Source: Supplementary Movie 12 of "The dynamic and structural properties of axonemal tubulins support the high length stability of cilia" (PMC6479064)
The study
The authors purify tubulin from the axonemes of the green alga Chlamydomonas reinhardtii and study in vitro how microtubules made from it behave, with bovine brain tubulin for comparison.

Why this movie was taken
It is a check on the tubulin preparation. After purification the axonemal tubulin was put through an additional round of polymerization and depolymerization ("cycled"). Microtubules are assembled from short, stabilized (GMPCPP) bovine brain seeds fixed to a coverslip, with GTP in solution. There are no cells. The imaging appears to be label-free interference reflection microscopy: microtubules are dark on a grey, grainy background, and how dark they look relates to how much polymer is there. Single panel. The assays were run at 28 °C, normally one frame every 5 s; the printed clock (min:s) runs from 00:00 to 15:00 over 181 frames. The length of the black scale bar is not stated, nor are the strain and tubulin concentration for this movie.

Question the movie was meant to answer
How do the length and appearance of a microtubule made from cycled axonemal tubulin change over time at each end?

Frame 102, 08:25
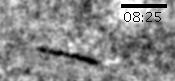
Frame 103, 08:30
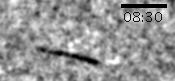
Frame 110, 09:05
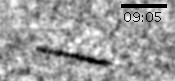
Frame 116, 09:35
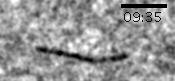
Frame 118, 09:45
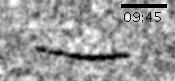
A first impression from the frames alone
Fast dark front runs along polymer that was already there. Seen: from 08:55 to 09:30 the dark front advances about 0.5 bar, at up to roughly 1 bar per minute. Later tip growth (09:45-11:15) is near 0.16 bar per minute. The front replaces the bright strip from its near side, and a pale tip is visible ahead of it at 09:25. Inference: a few leading protofilaments may be completed sideways into a tube, so the fast phase would be lattice closure and not tip elongation. Caution: the faint dark patch ahead of the bright spot at 09:00-09:05 lies where a background spot is already present at 00:00, 00:25 and 07:50. The leading polymer may therefore have reached only about 1.8 bars at 09:05, and up to about 0.2 bar of the advance could be true tip growth. Settling of a complete tube onto the glass is the main rival.

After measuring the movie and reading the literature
Lifted microtubule end settles, looking like growth
The fast dark front is real in this one microtubule, but the stretch it runs along had already held much of its final darkness minutes earlier and had turned bright in between, so this "fast growth phase" is probably mostly a lifted end settling back on the glass, although that cause was not tested directly.

What could not be tested comes first. There is no height calibration and no label reporting incorporation, so cause is inferred. In other movies the sign I rely on is present before only 2 of 6 fast events.

By interference reflection a microtubule on the glass is dark. Raised by something like a quarter of a fringe, it can turn brighter than the background. This movie appears to contain that change.

The front is real. From 08:55 to 09:35 the dark part of the right extension advances about 23 pixels, half a bar, at up to 1.4 bars per minute; before and after, growth is 0.12-0.17. Drift is below a tenth of a pixel and no frames repeat.

Polymer did lie ahead of it, as the first reader said. With the early empty frames subtracted, the stretch to be swept carries signal in 34 of 42 frames, and in none of the blank or control ones. The signal is dark, then bright, dark for one frame at 06:30 out to 121 px, bright again, partly dark at 07:50-08:10, and bright until the front arrives. At 06:30 and 07:55-08:10 the stretch at 106-114 px had 0.7-0.8 of its final darkness; just after the front it had 0.7-0.9. The polymer end moved only about 5 px from 06:30 to 09:35.

For this one event, the best reading is that a lifted end, holding much of its final mass, settled back from its near side (about 80%). Completion of a few protofilaments is not supported as the cause of the front. But darkness at 06:30 was not full (0.63 overall), and was about 0.6 before lifting too. An incomplete sheet that landed and then closed as it straightened remains possible; the glass-bound core varies by some 30% in the same frames, so height and mass cannot be told apart.

The repeat is limited. Movie 3 shows bright polymer before both detected jumps. Movie 5 (0 of 1) and Movie 11 (0 of 3) do not. The one bovine filament measured had no fast event. Landing is therefore no general account of the paper's fast phases.

The paper titles this movie a fast growth phase. Its text and Figure 5 give the catch-up of protofilaments along leading ones, which is the first reader's explanation. A reviewer asked about bending out of plane; fluorescence movies were the answer. What I did not find there is the bright inversion, or the measurement that the swept stretch was already dark earlier. Two-colour interference imaging together with labelled incorporation during a front would decide it.

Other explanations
1. Sideways completion of a few leading protofilaments as the cause of the front (first reader; paper's Fig. 5 step II). For: dim curved tips and TEM open sheets in the paper; incomplete contrast before straightening. Against: much of the darkness was there at f79 and f96-99, and the bright amplitude is large. About 5-8%.
2. Mixed: a lifted incomplete sheet lands (front) and closes afterwards at f116-118. For: about 0.6 of final contrast at f64-67 and f79. Against: the core varies as much without growth, and x=110-114 reached 0.88-1.09 in f96-99. About 30% that some closure follows landing; compatible with the main explanation.
3. Fast true tip elongation. The end moves only 4-5 px from f79 to f116, so at most about 0.1 bar. Below 5% for the bulk.
4. Background spot, drift, focus or splice. Drift below 0.1 px, control block silent, no repeated frames; the f101-102 dark smear passes before the front. Below 3%.
5. A second filament alongside. Not excluded optically; signal is continuous with the end for about 3 minutes. Below 5%.

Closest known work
PMC6479064 (source, opened): nearest. Same event type, named fast growth and assigned to templated protofilament growth. It does not, in what I read, describe the bright inversion or measure earlier darkness in the swept stretch. What is left as new is that measurement for one filament in Movie 12.
PMC11451753 (opened, find-passages only): IRM images of microtubules arise from interference of scatter with the substrate reflection. Supports the optical basis; no landing case in the passages.
PMC6510761 (abstract only): fluorescence interference contrast gives microtubule height. Same principle, other method, no growth question.
PMC3243706 (abstract only): theory of sheet-to-tube closure, the rejected rival.
PMC6486835 (Mahamdeh, IRM of microtubules): tried, not in the open collection, so what it says of height is unread.

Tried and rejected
My first draft said Movie 11 shows a bright patch before its jump. The event count does not bear this out: Z is near zero before all 3 detected events, and pre/post darkness of 0.67-0.99 suggests threshold flicker in at least two. The patch seen in a check falls at the jump, not before it. In Movie 3 an earlier, slower advance (about f86-94) was not caught by the detector; brightness there rose with the advance, from 16-17 at f82-84 to 40-43 at f90-93, not clearly before it. Front tracking on raw frames was confused by background and replaced. The any-polymer tip is lost at contrast nulls and false at f101-102, so the tip fit used chosen frames. Protofilament number was not estimated because clipping and height both change contrast. Peak bright/dark ratios were not used. Movie 10 shows a segment appearing within about 20 s (f143-147); landing of unbleached polymer and new growth would look alike. Bar not converted to micrometres.

